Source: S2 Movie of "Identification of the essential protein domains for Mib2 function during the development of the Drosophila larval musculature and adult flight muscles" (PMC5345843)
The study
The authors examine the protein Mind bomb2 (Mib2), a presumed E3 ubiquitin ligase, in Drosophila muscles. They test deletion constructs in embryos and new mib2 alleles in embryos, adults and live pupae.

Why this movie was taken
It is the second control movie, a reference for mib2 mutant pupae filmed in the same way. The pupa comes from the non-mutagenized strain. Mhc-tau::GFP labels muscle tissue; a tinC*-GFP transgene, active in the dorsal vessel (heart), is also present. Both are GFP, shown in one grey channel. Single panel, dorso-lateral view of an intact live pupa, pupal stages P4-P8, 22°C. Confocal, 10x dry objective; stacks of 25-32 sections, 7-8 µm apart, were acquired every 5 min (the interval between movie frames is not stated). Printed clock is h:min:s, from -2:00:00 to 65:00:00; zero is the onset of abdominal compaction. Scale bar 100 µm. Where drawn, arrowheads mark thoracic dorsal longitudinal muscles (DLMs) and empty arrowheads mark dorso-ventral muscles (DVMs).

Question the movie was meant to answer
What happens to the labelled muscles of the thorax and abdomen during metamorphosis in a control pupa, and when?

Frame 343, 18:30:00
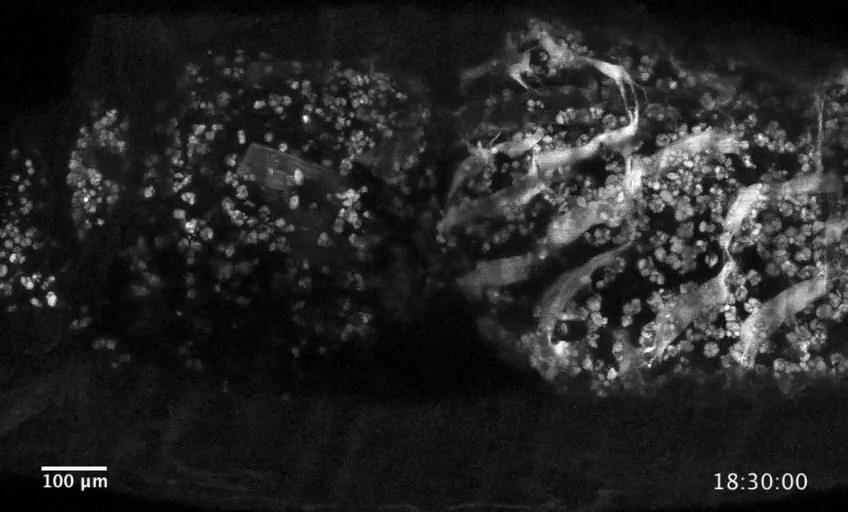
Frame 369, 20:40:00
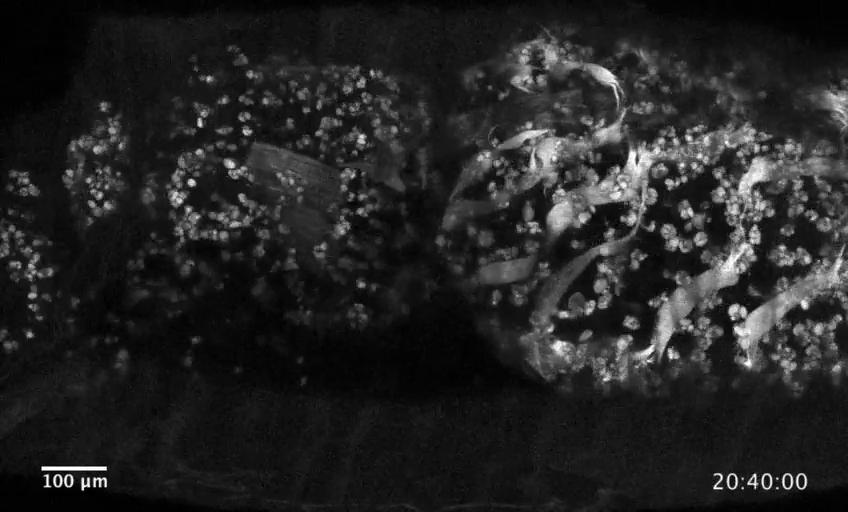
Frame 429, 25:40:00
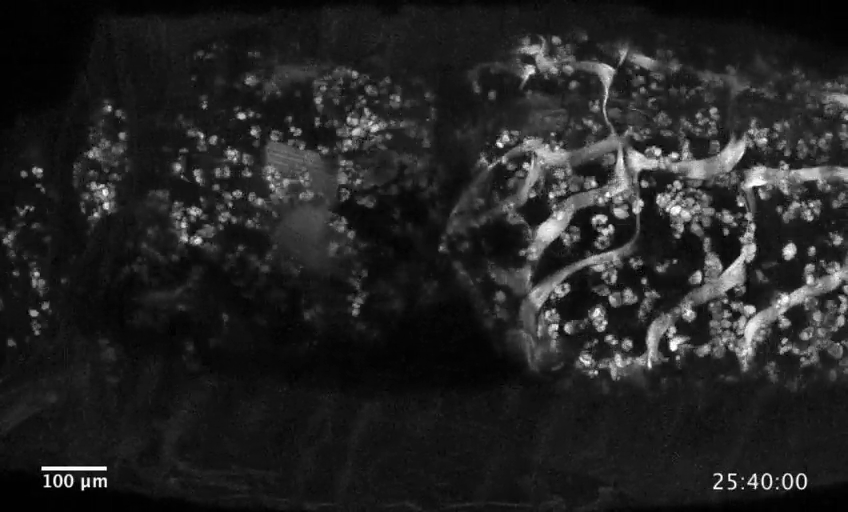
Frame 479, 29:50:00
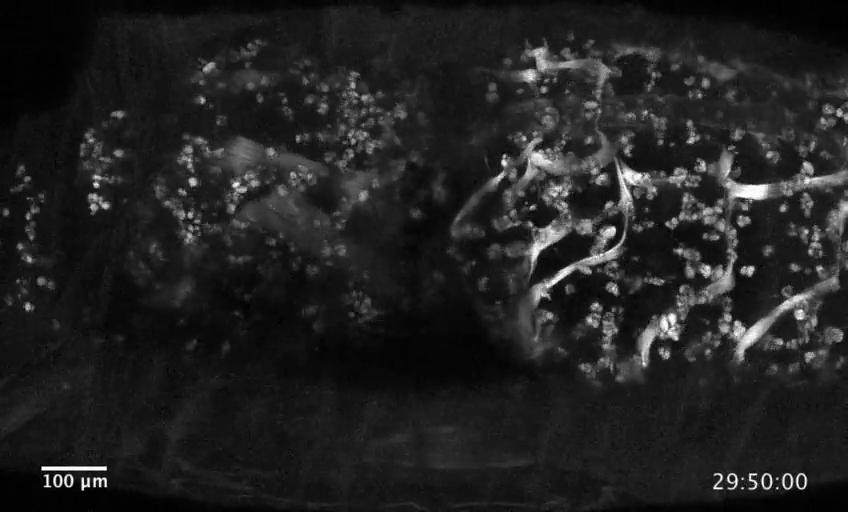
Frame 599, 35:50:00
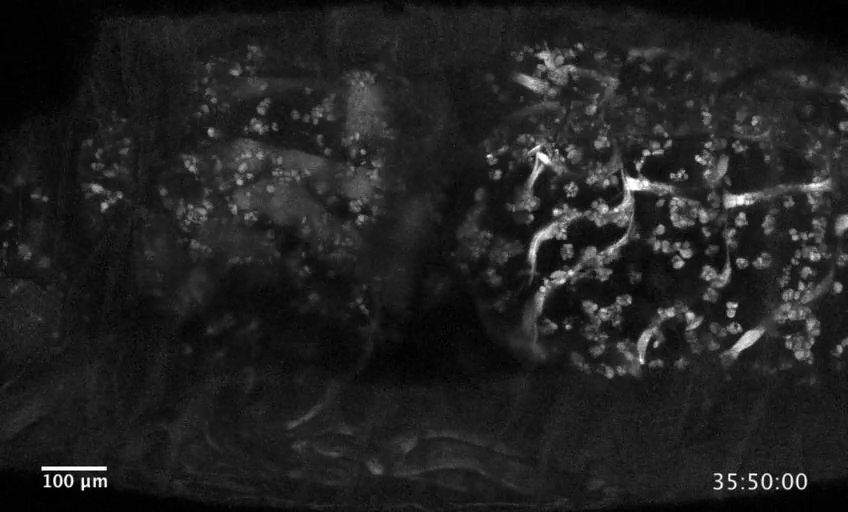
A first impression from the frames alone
The strand across the midline turns wavy before it disappears, so it is slack instead of tense. Seen: the Mhc-tau::GFP strand that spans the midline is fairly straight at 18:00-20:40. It looks kinked or wavy at about 23:50-26:00, thins while still wavy at 28:20-29:50, and is hardly visible at 30:40. The strand along the segment border on the near side stays straight or smoothly bent over the same time. A buckled strand cannot carry much pull, which argues against the earlier note that these strands are drawn out under tension, at least for this one and at this time. Inference: its two attachment points may approach each other. Known from other work: histoblasts replace the larval abdominal epidermis and the sheets meet dorsally at roughly this pupal age, which could bring attachments on the two sides together. Alternatives are an elongating strand, release of one end, or push from hemolymph or the heart.

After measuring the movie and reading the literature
Bent midline muscle strand lengthens as muscles separate
In one fly pupa, a thin muscle strand crossing the back midline becomes gently bent before it fades, but for most of that time the two muscles it joins move apart and the strand lengthens, so the bend alone does not show that it is slack.

Three limits come first. The data hold one traceable strand in one pupa; tension cannot be measured without cutting or 3D stacks; and a comparison pair without a strand, in mutant movie S4, shows no clear separation, so nothing here is shown to be general.

During fly metamorphosis most larval abdominal muscles are destroyed, but a few dorsal ones persist and are reshaped. Here the facing tips of a left and a right persistent muscle join by fine processes across the heart at about 13-16 h. The first reader saw the resulting strand turn wavy before vanishing and concluded that it was slack.

The bend is real: a bow of 4.5-6 pixels is present in all ten sampled frames from 22.7 to 26 h, which excludes scan jitter. A stronger bend forms low on the strand by 28 h, and by about 29-31 h the strand is lost among bright round cells. The contrast with an earlier straight state is overstated: at 18-20 h it is a curved group of two or three strands, and its excess length is only 2-6% throughout. The border strand is straighter, 1-3% in 11 of 12 frames.

The inference of slack from approaching attachments fails for most of the window. The muscles do approach by 10-16%, but this ends near 22 h. They then separate, from about 60 to 100 pixels, in every column window tried, and the strand's contour grows from about 44 to 66 pixels by 28 h. A second pair in this movie separates as well. The heart's upper edge hardly moves after 23.7 h, so a shift of the whole pupa does not explain this.

Some measurements go against a strand drawn out under pull. From 28.6 to 30 h, when bending is strongest, the end-to-end distance falls by 6%. The muscles do not spring apart when the strand is lost. Late slack, brief slack at 22-24 h and strand growth therefore remain open. That the heart deflects the strand is a guess from position.

Repetition of the bend cannot be tested: S1 shows one crossing strand at the image edge for about an hour, and none was seen in S3-S5.

The source paper says only that these muscles are remodelled. The nearest study, PMC4785973, reports extensions perpendicular to the midline, 40% lengthening, and later loss of the extensions. Joining and bending were not found there. What remains is a small detail of a known process, and the slackness claim is not supported.

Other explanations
Percentages overlap.
1. Slack throughout 23.8-30.7 h because attachments approach (first reader). Against: gap and strand length rise to about 28 h. Under 10%.
2. Brief slack at 22-24 h. For: a 10-16% narrowing (four windows) ends as the bow appears. Against: the gap already widens at 23-24 h. About 20%.
3. Late slack at 28-30 h. For: chord falls 63.0 to 59.1 px, ratio about 1.06, no recoil on loss. Against: hand-set ends, poor contrast, cell overlap, and contour falls too. About 30%.
4. Strand grows faster than the gap opens. Fits the late ratio; not separable from drawing out in these data. About 20%.
5. Round bright cells push, hold or remove it. A bright cell lies on it near y=100-105 in frames 465-487, but cells are everywhere and residence was not measured. About 15% for the bend.
6. Scan motion, drift or projection. The bow persists over 10 of 10 sampled frames; a straight 3D strand cannot project as wavy. About 5%.
7. Release of one end. Both ends stay joined to fibres until the middle is lost. Under 5%.

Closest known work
NEAREST: PMC4785973 (opened, passages). Dorsal internal oblique muscles rotate toward the midline in the first 25 h after head eversion, 'resulting in extensions that were perpendicular to the midline', lengthen about 40%, then shorten until +60 h as the extensions vanish. Same: the likely muscles, thin extensions, their loss. Left as new: left-right joining, gentle bending, and lengthening while joined, in one pupa; not found in the passages read (its video S3 was not viewed).
PMC4855724 (opened, passages): rotation and thinning; detachment only after AMPK-alpha silencing.
PMC5399620 (opened, passages): laser cuts show tension in adult abdominal myotubes at 36-40 h APF; different muscles.
PMC3314956 (opened, passages): larval epidermal cells move posteriorly to about 28 h APF, then dorsally. Movie 22-28 h is roughly 25-30 h APF by the paper's factor, so an epidermal influence is possible but untested.
PMC12393715 (opened, passages): hemocytes fragment larval muscles.
PMC3521216 (opened, passages): nothing on strands.

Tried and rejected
Contour/chord as proof either way: phases before 27 h overlap within jitter, and early values depend on which of 2-3 strands is followed. Ridge gap late in the movie overstates junction separation, because the lower fibre body sinks while its cone stays near y=140; values after frame 541 are a repeated still and not used. S1 edge gap (83-113 px) slides along the fibre; not used. S4 unjoined pair: first frames and several picks wrong, usable only as 'no clear widening'. S3 close-up: no crossing strand seen. Heart edges before 23.7 h inconsistent, so my earlier statement of a fixed heart is narrowed. Recoil: none at 10 min sampling, not decisive.

